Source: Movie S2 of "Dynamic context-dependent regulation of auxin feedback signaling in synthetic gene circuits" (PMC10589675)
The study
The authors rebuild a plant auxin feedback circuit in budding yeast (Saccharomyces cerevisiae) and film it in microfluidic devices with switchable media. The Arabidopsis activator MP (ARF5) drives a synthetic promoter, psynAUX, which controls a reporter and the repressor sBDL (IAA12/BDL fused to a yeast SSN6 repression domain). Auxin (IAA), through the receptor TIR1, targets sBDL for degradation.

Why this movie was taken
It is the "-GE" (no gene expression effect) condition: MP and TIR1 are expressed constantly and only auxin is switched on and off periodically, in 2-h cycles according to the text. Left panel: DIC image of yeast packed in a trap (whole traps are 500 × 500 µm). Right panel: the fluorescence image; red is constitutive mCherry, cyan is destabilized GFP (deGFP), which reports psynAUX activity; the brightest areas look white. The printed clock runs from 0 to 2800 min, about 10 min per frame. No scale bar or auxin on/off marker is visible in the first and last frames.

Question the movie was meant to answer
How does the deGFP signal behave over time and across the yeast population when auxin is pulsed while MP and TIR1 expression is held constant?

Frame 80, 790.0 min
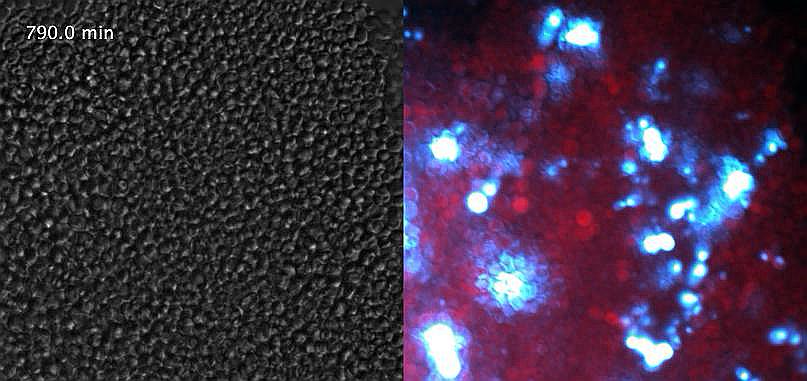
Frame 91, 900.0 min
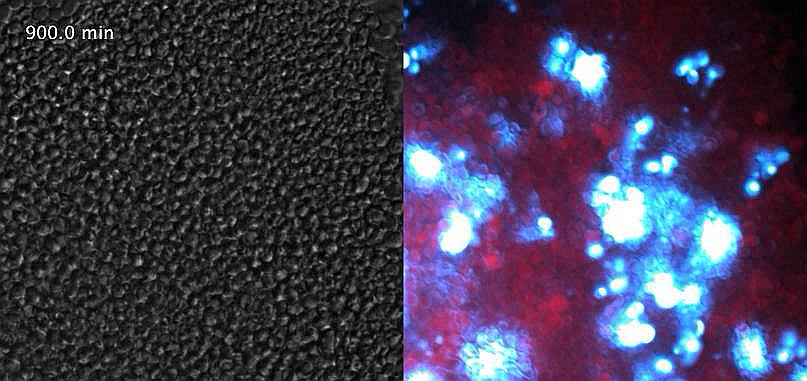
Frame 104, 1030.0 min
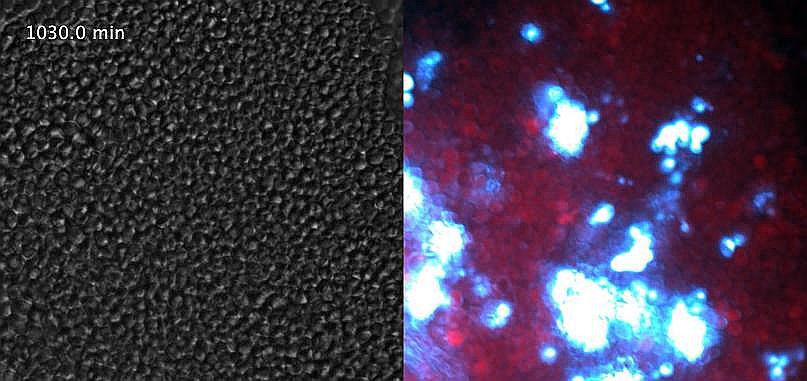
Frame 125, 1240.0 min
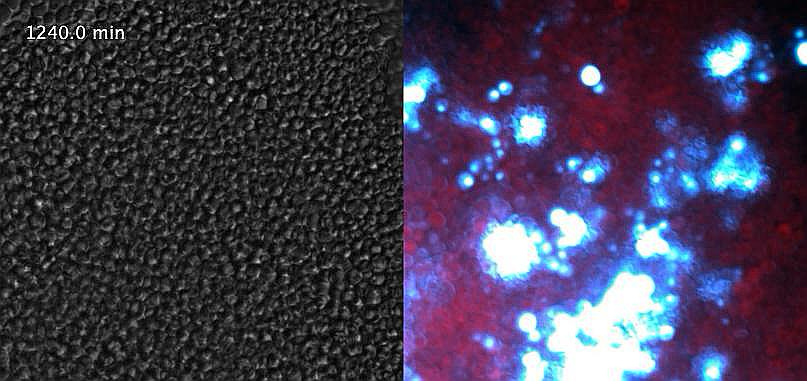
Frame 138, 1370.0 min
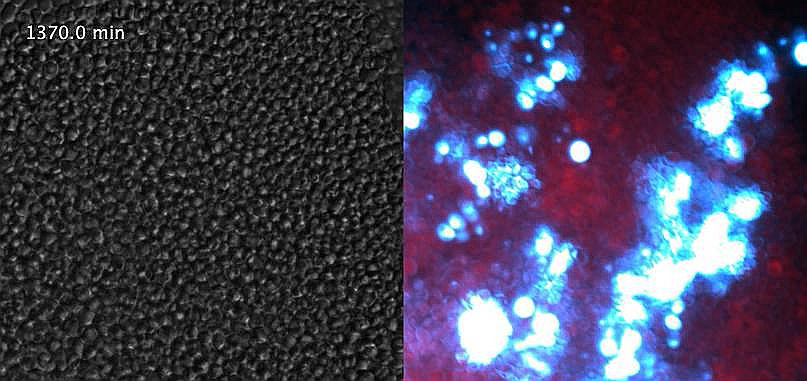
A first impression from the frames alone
Two response modes: coherent graded fields and all-or-none single cells. Seen: several patches of neighbouring cells rise together to similar intermediate deGFP with no bright founder, and some plateau there, as the rosette does. Elsewhere isolated cells go from faint to saturated in about 30-150 min with dim neighbours. Inference: the fields look like relatives that inherited a nearly identical hidden state and crossed a threshold generations later, while isolated cells cross by noise. Delayed coordinated switching would mean memory held in MP, TIR1, sBDL or chromatin before deGFP reports it.

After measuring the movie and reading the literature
Glowing yeast rosettes may be out-of-focus light
Patches of yeast that seem to switch on together at a medium level may be bright cells in another layer shining through their neighbours, and the movie does not show two separate kinds of response or an inherited memory.

The reader saw two behaviours in yeast carrying an auxin-response circuit: patches of neighbours that brighten together to a medium level, and lone cells that go from faint to saturated. The suggestion was that patches are families sharing a hidden inherited state. The tests this needs, lineage, depth and unclipped images, cannot be made with this movie.

Both appearances are real as images. The central patch arises with no bright cell visible beforehand, and the late rosette holds a medium level for about 170 min. But only 1 of the 2 patches measured plateaus; the central one grows a saturated core of about 560 pixels. Some numbers favour two modes: in 83 tracked onsets, 69 lone objects rise in a median of 60 min and 14 patch-like ones in 90, and 74 of 98 long intermediate plateaus are patch-like. Others favour a continuum: speed changes gradually with sharpness (Spearman 0.50), one component fits rise time best, and 24 of the 98 plateaus are lone objects.

What makes a patch look evenly half-bright? In Movie S4, where cells are resolved, rosettes are petals of cells around a spot. In the single S4 rosette measured this way, the saturated core shrinks to 36% and regrows nearly threefold within 140 min, while recorded light rises by 9% in each half. That fits a steady bright source in another layer seen through shifting cells, although clipping could hide a dip in total light. Halos in S4 are stronger on the crowded side than at the thin edge, but object size differs too. Rosettes appear by eye in all four other movies, and no optical sectioning is described.

In S2 itself the evidence is weaker and partly contrary: in the one patch tested, core and total rise together, texture, glow and DIC move alike, and texture does not match DIC. Those fit in-plane relatives as well. If patches are families, an ordinary heritable cause is at hand: circuit parts are on pGADT7, described by this group as an episomal plasmid at 10-30 copies, and 2-micron copy number varies between cells.

Lone cells need not be noise-driven switchers: the one disc followed stayed a single object for about 570 min, though small satellites sat beside it early.

The paper reports timing between whole traps, not patches. I put out-of-focus light at about 60% and inherited circuit memory at about 6%. The two-mode and memory claims are not supported; confocal stacks of integrated circuits would decide.

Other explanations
1. Clonal patches set by plasmid copy number (about 25% as the main cause of patches; may also decide which cells are bright). FOR: circuit parts are on pGADT7 under drop-out selection; the same group calls it a 'middle-copy (~10-30 copies) episomal plasmid'; 2-micron plasmids vary and missegregate; the central patch's glow, texture and DIC move together, as in-plane relatives would. AGAINST: ancestry and copy number not measured.

2. Inherited circuit state in MP, TIR1, sBDL or chromatin, the reader's reading (about 7%). FOR: no visible in-plane founder; co-moving texture. AGAINST: no lineage test was possible; a founder in another plane is invisible; similar rosettes occur in the other circuits; copy number predicts the same.

3. Local auxin or nutrient differences (about 8%). FOR: reporter level rises and falls slowly over the field. AGAINST: dark cells lie next to bright ones and patches move with the cells.

4. For the isolated bright objects: arrested, enlarged or dead cells instead of noise-driven switchers. FOR: 1 of 1 disc followed stays a single object from frame 111 to its exit near 169 (about 570 min), area 234 -> about 330 px; giant saturated cells in S4; authors correct for dead or non-growing cells. AGAINST: small satellites sit beside that disc at frames 111-129, possibly buds; other bright objects form clusters.

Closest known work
PMC8242030 (passages opened), nearest: same group, similar device and analysis; dEGFP circuits on pGADT7, described as 10-30 copies; reports that synchrony did not depend on episomal versus integrated expression. Differs: other circuit, and the passages read do not discuss rosettes or two response modes.
PMC7652418 (passages opened): 2-micron plasmid copy-number heterogeneity and missegregation followed with a GFP reporter. Same: heritable plasmid-borne source of bright and dark cells. Differs: other plasmid, flow cytometry, no spatial patches.
PMC7599190 (not opened; abstract): review of GAL transcriptional memory; a lead for the memory reading.
PMC5293160 (not opened; abstract): history-dependent uniform or variable GAL induction; no spatial fields.
Two searches for the out-of-focus or lensing effect in yeast traps found nothing directly comparable. What is left as new: nothing biological that this movie establishes.

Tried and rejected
- Texture-versus-glow velocity: in the S2 central patch both move alike, which counts mildly against separate layers; S4 differences of 15-30 px over 20-24 frames could come from the glow tracker.
- DIC/deGFP texture correlation: null, mildly against. Red-channel texture: not used, may come from display mixing or compression.
- Template track of the central patch trailed it; re-centred glow track used instead. The automatic track of the late rosette locked onto a saturated neighbour, so it has no core/total or motion test; a hand-placed ROI was used and frames 262-263 dropped. Second S4 rosette began on a neighbouring cell; early frames dropped.
- Half-radius of S4 objects by position: confounded by giant cells.
- Lineage reconstruction: not possible at this density, resolution and 10-min interval.
- A check and part of a check failed (missing module; lost seed) and were rerun.

